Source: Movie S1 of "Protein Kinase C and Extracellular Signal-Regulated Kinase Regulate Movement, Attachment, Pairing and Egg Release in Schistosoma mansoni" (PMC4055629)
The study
The authors collect adult male and female blood flukes from infected mice, keep worm pairs in culture, add drugs that alter the signalling enzymes protein kinase C (PKC) or ERK, and film the worms over four days to score their behaviour.

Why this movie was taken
It is the control with no drug. Adult worms, placed in 24-well plates as male-female pairs, are kept in RPMI 1640 medium at 37°C, replenished daily. They are filmed through a dissecting microscope with a colour video camera; there is no stain or fluorescent marker. It is a single view labelled "Control", with the culture time printed at top left. Clips were taken at 1, 24, 48, 72 and 96 h, so the film is not continuous and the worms in view may differ between clips. No scale bar or frame interval is given. In such movies the authors scored pairing, attachment of the male's ventral sucker to the plate, speed of the posterior tip, and coiling.

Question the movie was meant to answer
How do untreated adult worms look and behave in culture, and does this change over 96 h?

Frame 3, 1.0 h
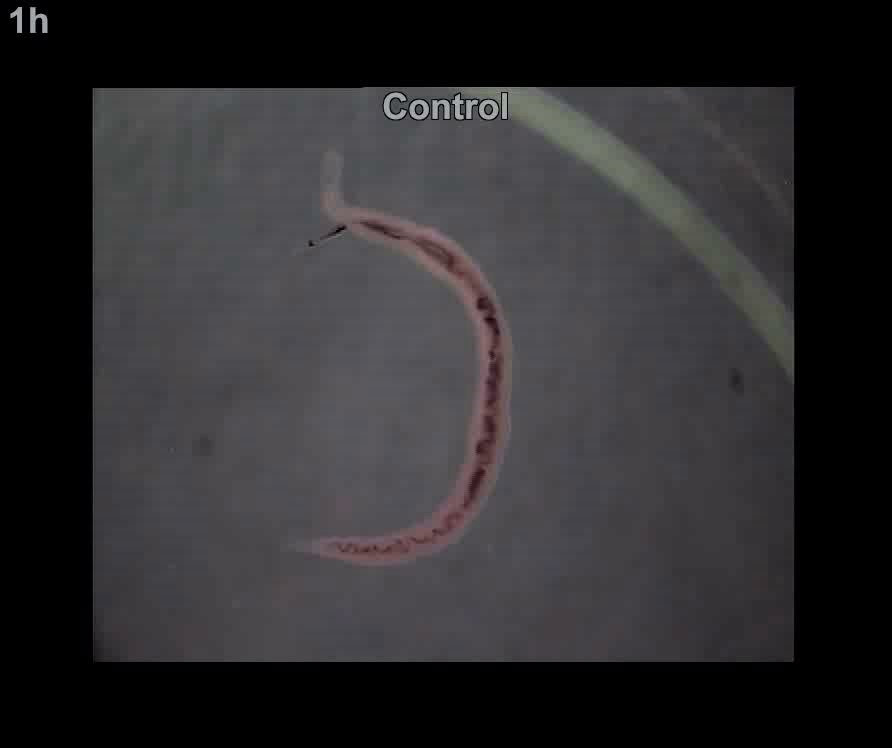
The system is an adult blood fluke pair, in which the muscular male normally folds his flanks into a gynaecophoric canal and holds the slender female inside. In the host, he anchors to vein walls with his ventral sucker, while layers of circular and longitudinal muscle, supplied by a well-developed nervous system (PMC3289605), bend and stretch the body. Both sexes eat blood and store its haem as dark haemozoin in a blind gut. A syncytial tegument covers them. In other work, active PKC and ERK are found in the adult tegument (PMC5071895), and active ERK also in muscle and gonads (PMC10522684). The study asks whether altering these kinases disturbs pairing, grip and movement; this drug-free clip sets the baseline.

At 1 h the worm body is intact and held in an open C, not a tight coil, so its muscles are not in sustained contracture. Dark gut contents run down most of its length, splitting into two strands behind the pale, bent head end, as expected of paired caeca, and winding toward the tapered tail. A thin dark process leaves the body just behind the head. It is probably the female's front end emerging from the canal, which would make this a pair, though debris is possible. One still cannot show movement or confirm sucker attachment.

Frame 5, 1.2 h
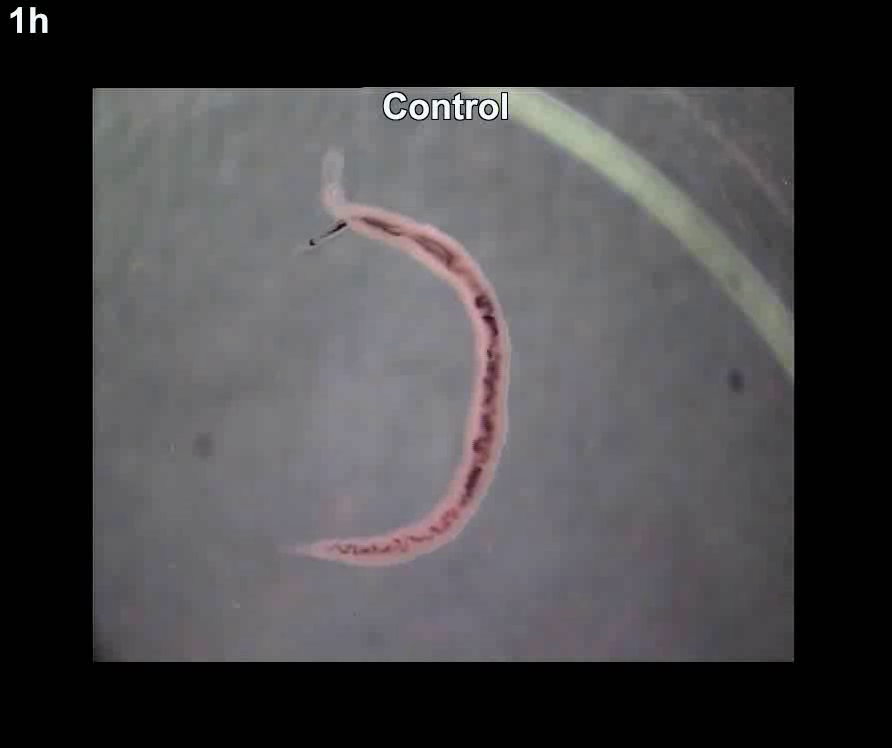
The worm holds its posture over this interval: the open C, the bent head end and the thin dark process beside it stay almost exactly where they were, and the tapered tail has shifted by too little to call a stroke. The overall brightening is the clip fading in, so the paler tegument and clearer gut contents do not reflect a change in the animal. The printed clock still reads 1 h, so these frames are probably only moments apart, and the stillness does not show that the worm is inactive.

The dark haemozoin also keeps its pattern along the gut, giving no sign of a strong peristaltic wave or of gut emptying between the two frames. The fixed front end would fit a ventral sucker gripping the plate, but a worm simply lying still would look the same. The thin process keeps its place against the body, which fits a female's front end held in the canal but does not rule out stuck debris.

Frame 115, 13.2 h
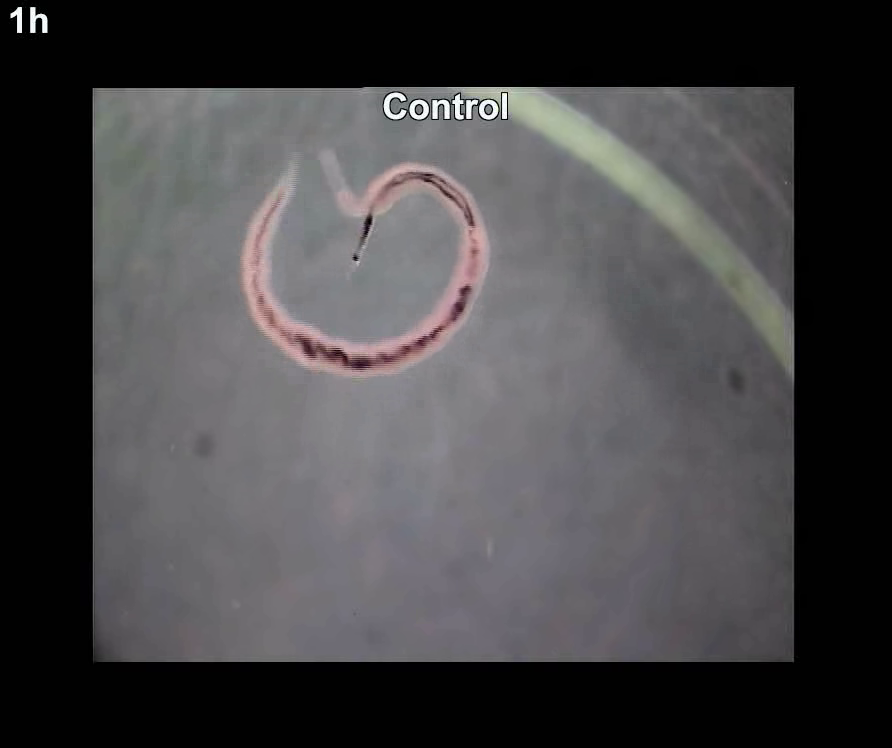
The worm is now bending strongly, curling its hind body round from an open C into a nearly closed ring. Longitudinal muscle on the inner flank is probably shortening while the outer flank yields. The tail starts slowly, hooks inward, reaches the thin process, then straightens and swings out beside the head as the front body arches more. During the sweep the body lengthens and thins by about a fifth, then partly recovers, so circular muscle is probably squeezing it longer as it bends. Because the hook reopens, this is active bending rather than sustained contracture. The clock still reads 1 h, so it took far less time than the frame labels suggest.

The neck hardly moves while the rest sweeps round it, which strengthens the case for a ventral sucker grip without proving it. The thin process turns with the adjoining body, so it is attached, and its dark core grows about half as long again toward the tip. That fits haemozoin moving forward in a live female's gut, or more of her emerging, better than stuck debris. If she is there, some of the dark material I assigned to one gut may be hers. The rest of its redistribution probably reflects bending and twisting more than gut transport.

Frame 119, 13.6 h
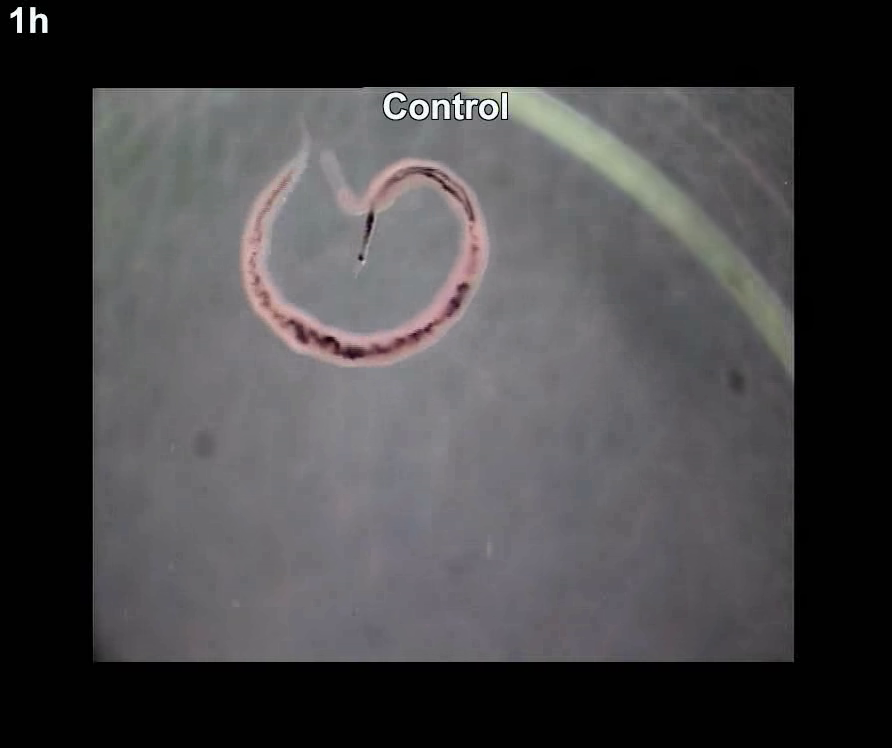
The worm is finishing its tail stroke and settling into the nearly closed ring, with muscle tone holding the curve. The hind body was still moving fast enough to smear its edges at the start. It then draws slightly inward, and the tapered tail stretches past the head with its tip gently curved before almost stopping. A quick stroke followed by a brief hold suggests phasic muscle bursts on a steady background tone, though a few frames cannot establish a rhythm.

The head and neck again stay put, as a ventral sucker hold would predict. The thin process swings a few degrees while the neck beside it barely moves. That could be the female's own movement, but the slight lift of the adjoining arch could also have pulled it. Its pale tip beyond the dark core fits a head in front of a haemozoin-filled gut, making a female likelier than debris. The dark clumps in the main body keep their order, so there is no sign of gut transport.

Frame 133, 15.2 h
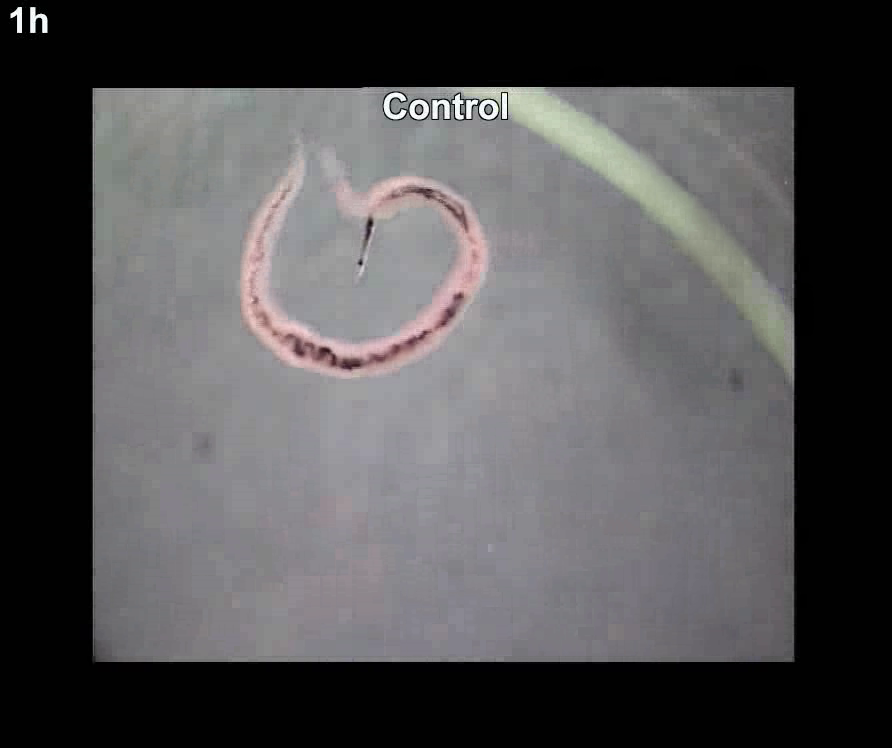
The worm keeps its near-ring posture but makes small, slow adjustments within it. The hind body first eases outward, widening the gap between tail and head, then swings partway back without repeating the earlier hook. Longitudinal muscle on the inner flank probably relaxes a little and then shortens again. Meanwhile the arch behind the neck sinks steadily, even after the tail reverses, so front and hind muscles seem to be adjusted separately rather than by one whole-body contraction. The tail tip ends farther back than it began, through bending, shortening or both.

The head stays almost fixed while the arch lowers, which again fits a ventral sucker hold but does not prove it. The thin process shifts slightly with the neighbouring body and barely changes angle, so it gives no new sign of moving on its own. The haemozoin clumps keep their order; slightly tighter zigzags in the hind gut could reflect folding as the body shortens, not gut transport.

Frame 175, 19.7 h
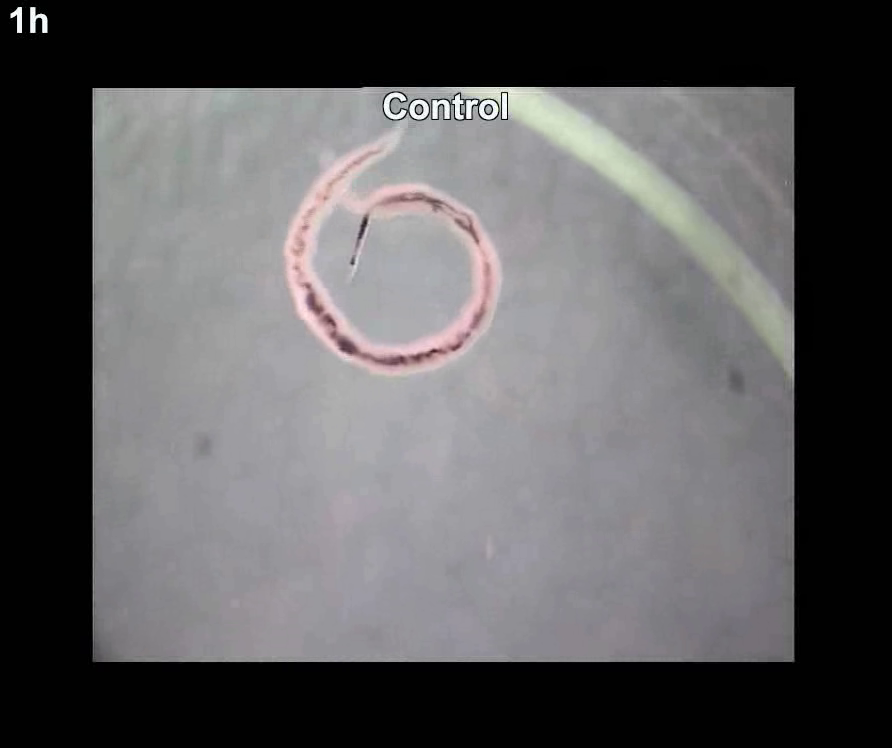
The worm tightens its near-ring until the hind body crosses its own neck, then partly releases the bend. The tail first closes in slowly past the head and lies along the front arch. The hind body then moves fast enough to smear before the tail lifts outward, leaving a rounder loop still crossed near the head. Inner-flank longitudinal muscle probably shortens and then relaxes toward the tail. The quick release argues against drug-like fixed coiling.

The body ends slimmer, its haemozoin zigzags loosen, and the pale stretch before the main dark mass lengthens. Circular muscle is probably squeezing the body longer while longitudinal muscle yields, though gut movement could contribute to the longer gap.

The head and neck hold their place while the tail passes, again consistent with a sucker grip. The thin process swings several degrees and back, beginning before the tail crosses and with little change in the neck. This modestly favours a live female moving, although slight rolling of the male could also turn her.

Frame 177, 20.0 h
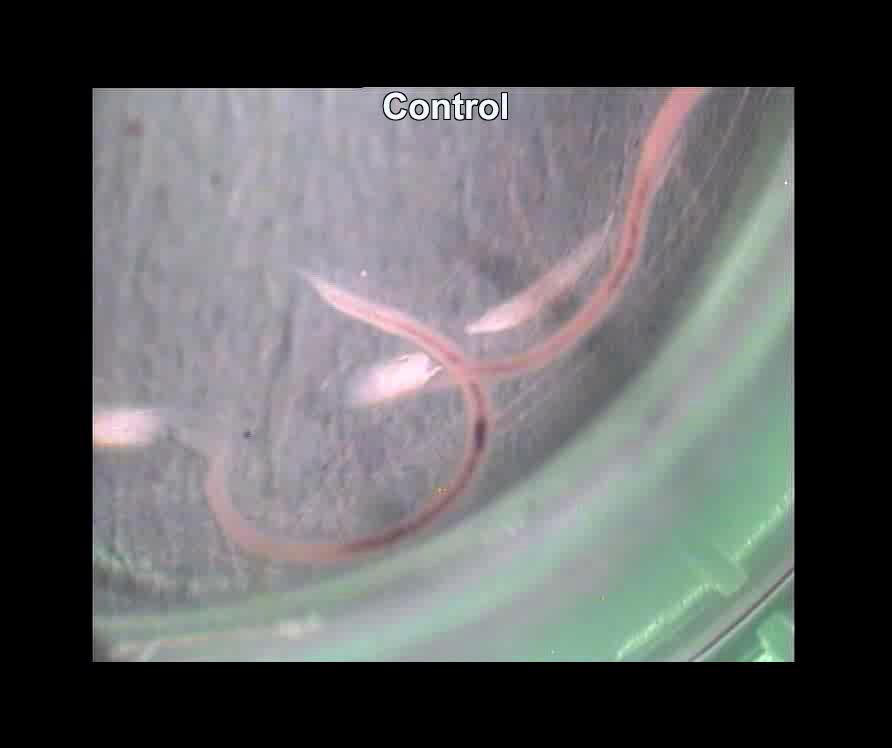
The film has cut to a new clip, probably the 24 h one, though its clock is not yet showing, so this change is not a movement of the earlier worm, and the animals may be different. The worm bodies here are long and slender, lying in broad open curves beside the well wall. One tapers to a fine pale tip and bends round to cross or meet another stretch of body. Longitudinal muscle on the inner flanks is probably holding these curves lightly, with circular muscle helping keep the bodies narrow; nothing suggests a contracted coil.

The gut carries a thinner dark line with only a few dense stretches. Worms without blood may digest or regurgitate their gut contents, but a different animal, sex or lighting could equally explain the paler look. The crossing does not prove pairing, because no canal is resolved, and no sucker hold can be judged. The bright elongated patches could be pale worm ends or glare, so I would not count worms from them.

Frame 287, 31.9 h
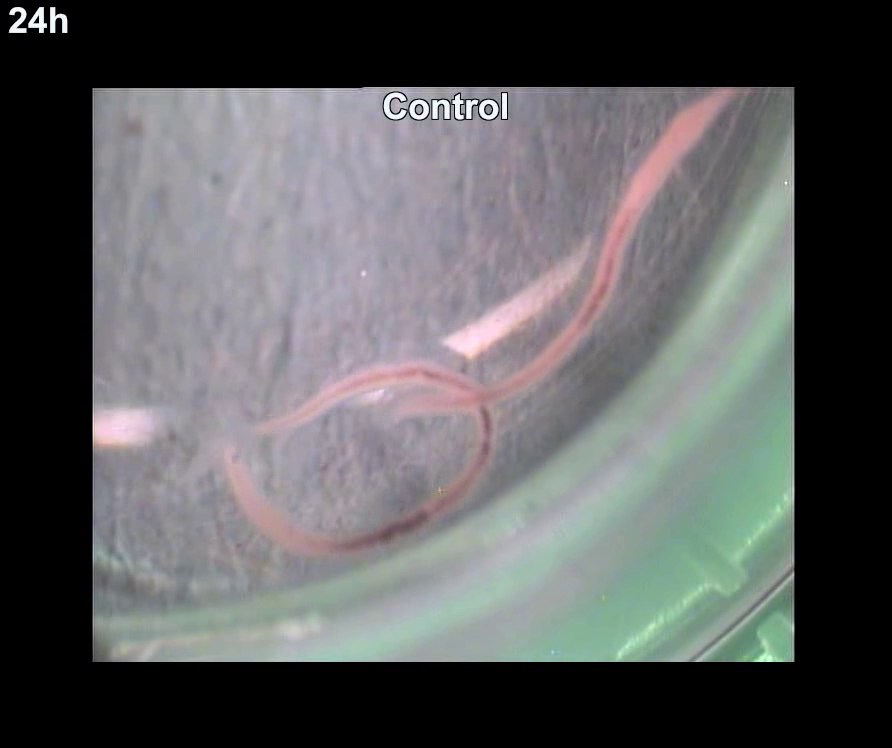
The slender worm is actively closing its open curve into a loop, and the clock now confirms this is the 24 h clip. Its pale, tapered end sweeps down quickly at first, then creeps toward its opposite end, nearly meets it and draws back slightly. Longitudinal muscle on the inner flank probably shortens and then eases, so this is again reversible bending rather than fixed coiling.

The second body now shows its own pale end, emerging past the crossing inside the loop, so two worms overlap here. The looped worm's thin body and dark gut suit a female, but neither sex is certain. No stretch of it looks enclosed in a canal, so if these are partners they are probably separated, at least here.

The haemozoin in the lower loop becomes a longer, denser stretch, through body shortening, rolling or gut movement. The bright patches keep to one line while the worms move, and only narrow and widen, so I now read them as glare, not worm ends.

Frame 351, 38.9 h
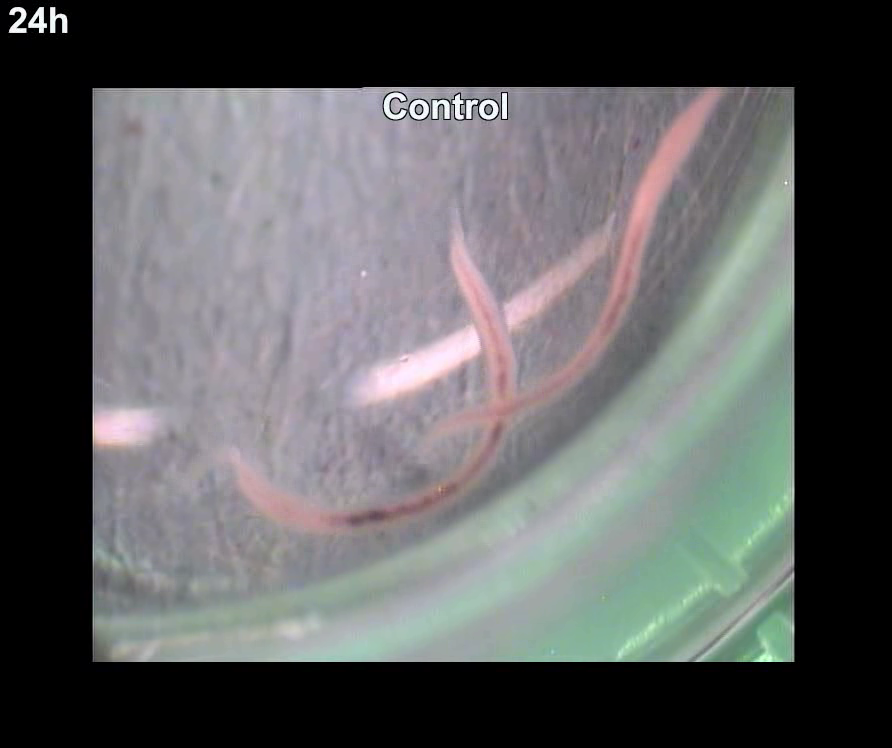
The slender worm reopens its loop, swinging its free tapered end away from its other end until it stands almost upright beyond the crossing. It barely stirs at first, then sweeps fast enough to blur its tip, and nearly stops while its clock still reads 24 h. Longitudinal muscle on the former inner flank probably relaxes as the opposite flank shortens. The tip even bends slightly the other way, so this is unlikely to be passive uncurling alone.

The opposite tip scarcely moves, as a sucker hold there would predict, though friction could also keep it in place. The second worm's pale end draws back and tilts downward, beginning before the fast sweep. That favours its own movement, although contact at the crossing could pull it. The two bodies shift independently, with no enclosing canal visible.

The dark gut stretch slides toward the still end as the pale segment between them grows thicker, then moves partway back and ends shorter. Longitudinal muscle is probably shortening that segment locally and drawing the gut along with the body wall, though some flow of the contents is possible. The return argues against lasting transport.

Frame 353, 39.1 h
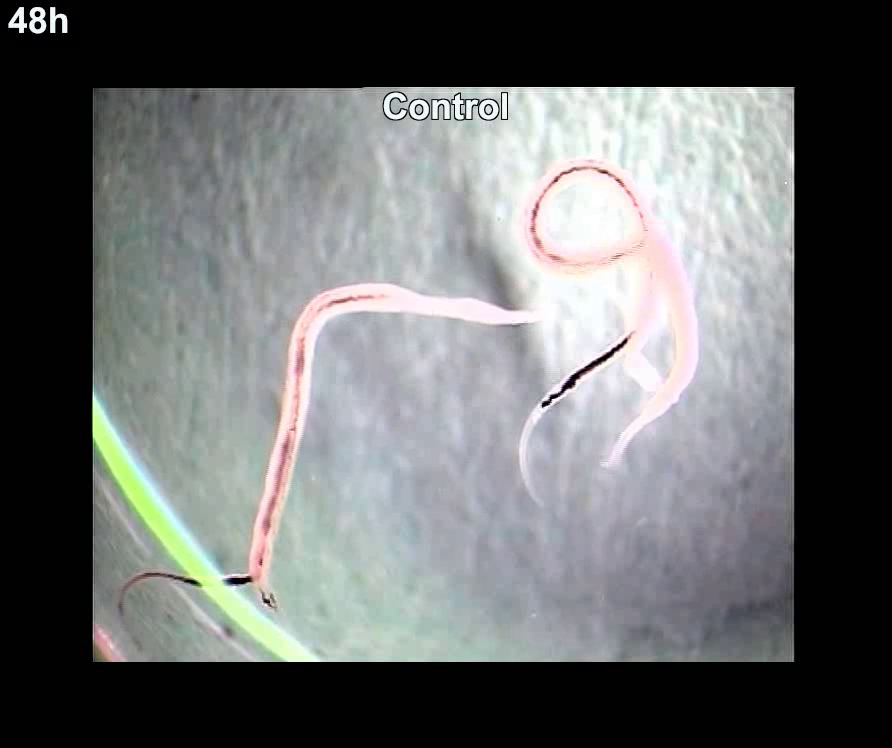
The film has cut to the 48 h clip, so these changed postures are not one movement, and the worms may be different animals. Two apparent male-female couples are in view. From the pale, thicker body of each presumed male, a slender process filled with near-black gut contents emerges close to one end, as expected of a female partly held in the gynaecophoric canal. This suggests that pairing is still possible after two days without drug, but it does not show that the worms separated at 24 h have re-paired.

One male holds a sharp bend between two straighter stretches; the other curls its mid-body into a single loop, probably by shortening inner-flank longitudinal muscle. Because this is one still moment, the loop cannot yet be called active bending or fixed coiling, and no sucker grip can be judged.

The dense haemozoin in the exposed females argues against a general loss of gut contents by 48 h, though harsher lighting exaggerates its contrast.

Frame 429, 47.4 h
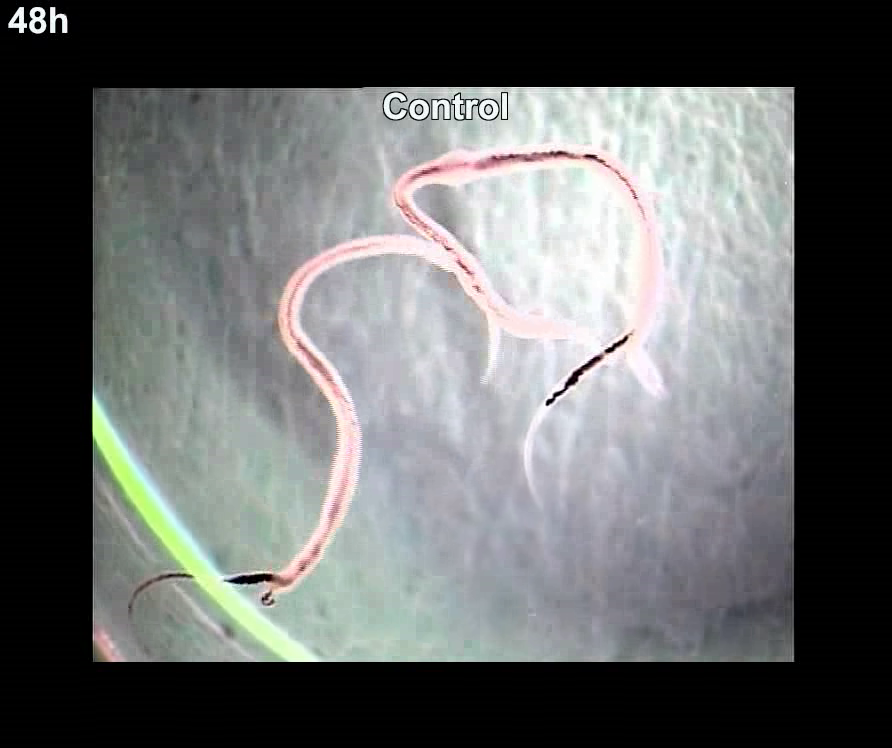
Both males are bending actively while their apparent partners stay put, so the loop I could not interpret at 48 h was a reversible posture, not fixed coiling. The looped male first sweeps his tapered tail inward past his own front and opens the loop into a broad, angular arch, moving less from midway on. Inner-flank longitudinal muscle probably relaxes while a new, sharper bend forms further back.

The other male lowers his tail slowly, and it then crosses the first male's hind body, its pale tip protruding beyond. His straight trunk becomes an S, probably as opposite flanks shorten at different levels, and its lower curve is still moving fast enough to smear at the end.

At his front, a dark ring-shaped mark, possibly the ventral sucker or the gut dividing there, stays fixed while a faint pale forebody appears beyond it, swings and fades from view, and the trunk behind it swings aside. Free movement on both sides of a fixed point fits ventral sucker anchorage well. The other male's front also hardly moves. The females keep their places, so vigorous tail movement does not dislodge them, although the trunk swing uncovers a little more of one dark gut. The darker arch could be stretched male gut or a female's gut within the canal rolling into view.

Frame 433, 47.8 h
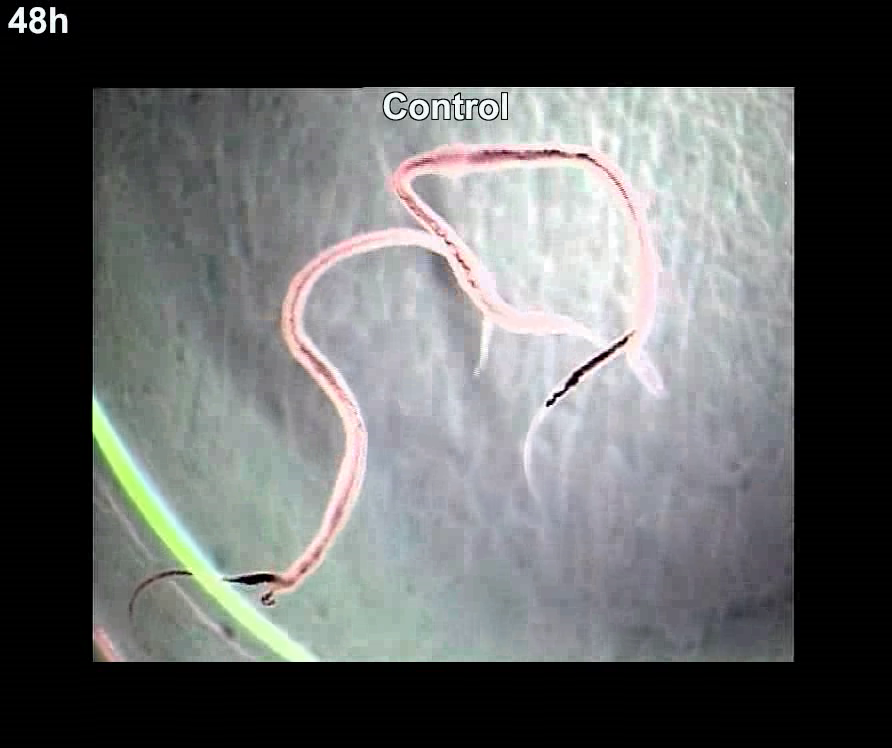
Both males continue their bends at a smaller scale, so this is probably the end of one burst of muscle activity. In the male near the well wall, the lower curve swings a little further out and its blurred edges sharpen as it slows, deepening his S. Longitudinal muscle on opposite flanks is probably still shortening at separate levels. His pale tail tip, beyond the other male's body, swings and draws back slightly. The deeper S may take up body length and pull the tip back, though the tail could also be shortening.

The arched male keeps his sharp bend but stretches his thin tail end toward his own front, where it reaches the base of the exposed female. Circular muscle probably squeezes the tail longer while longitudinal muscle yields. His arch looks smoother and redder, probably from slight rolling.

Both front ends and exposed females again stay put, as anchorage would predict. The gut patterns show no clear transport.

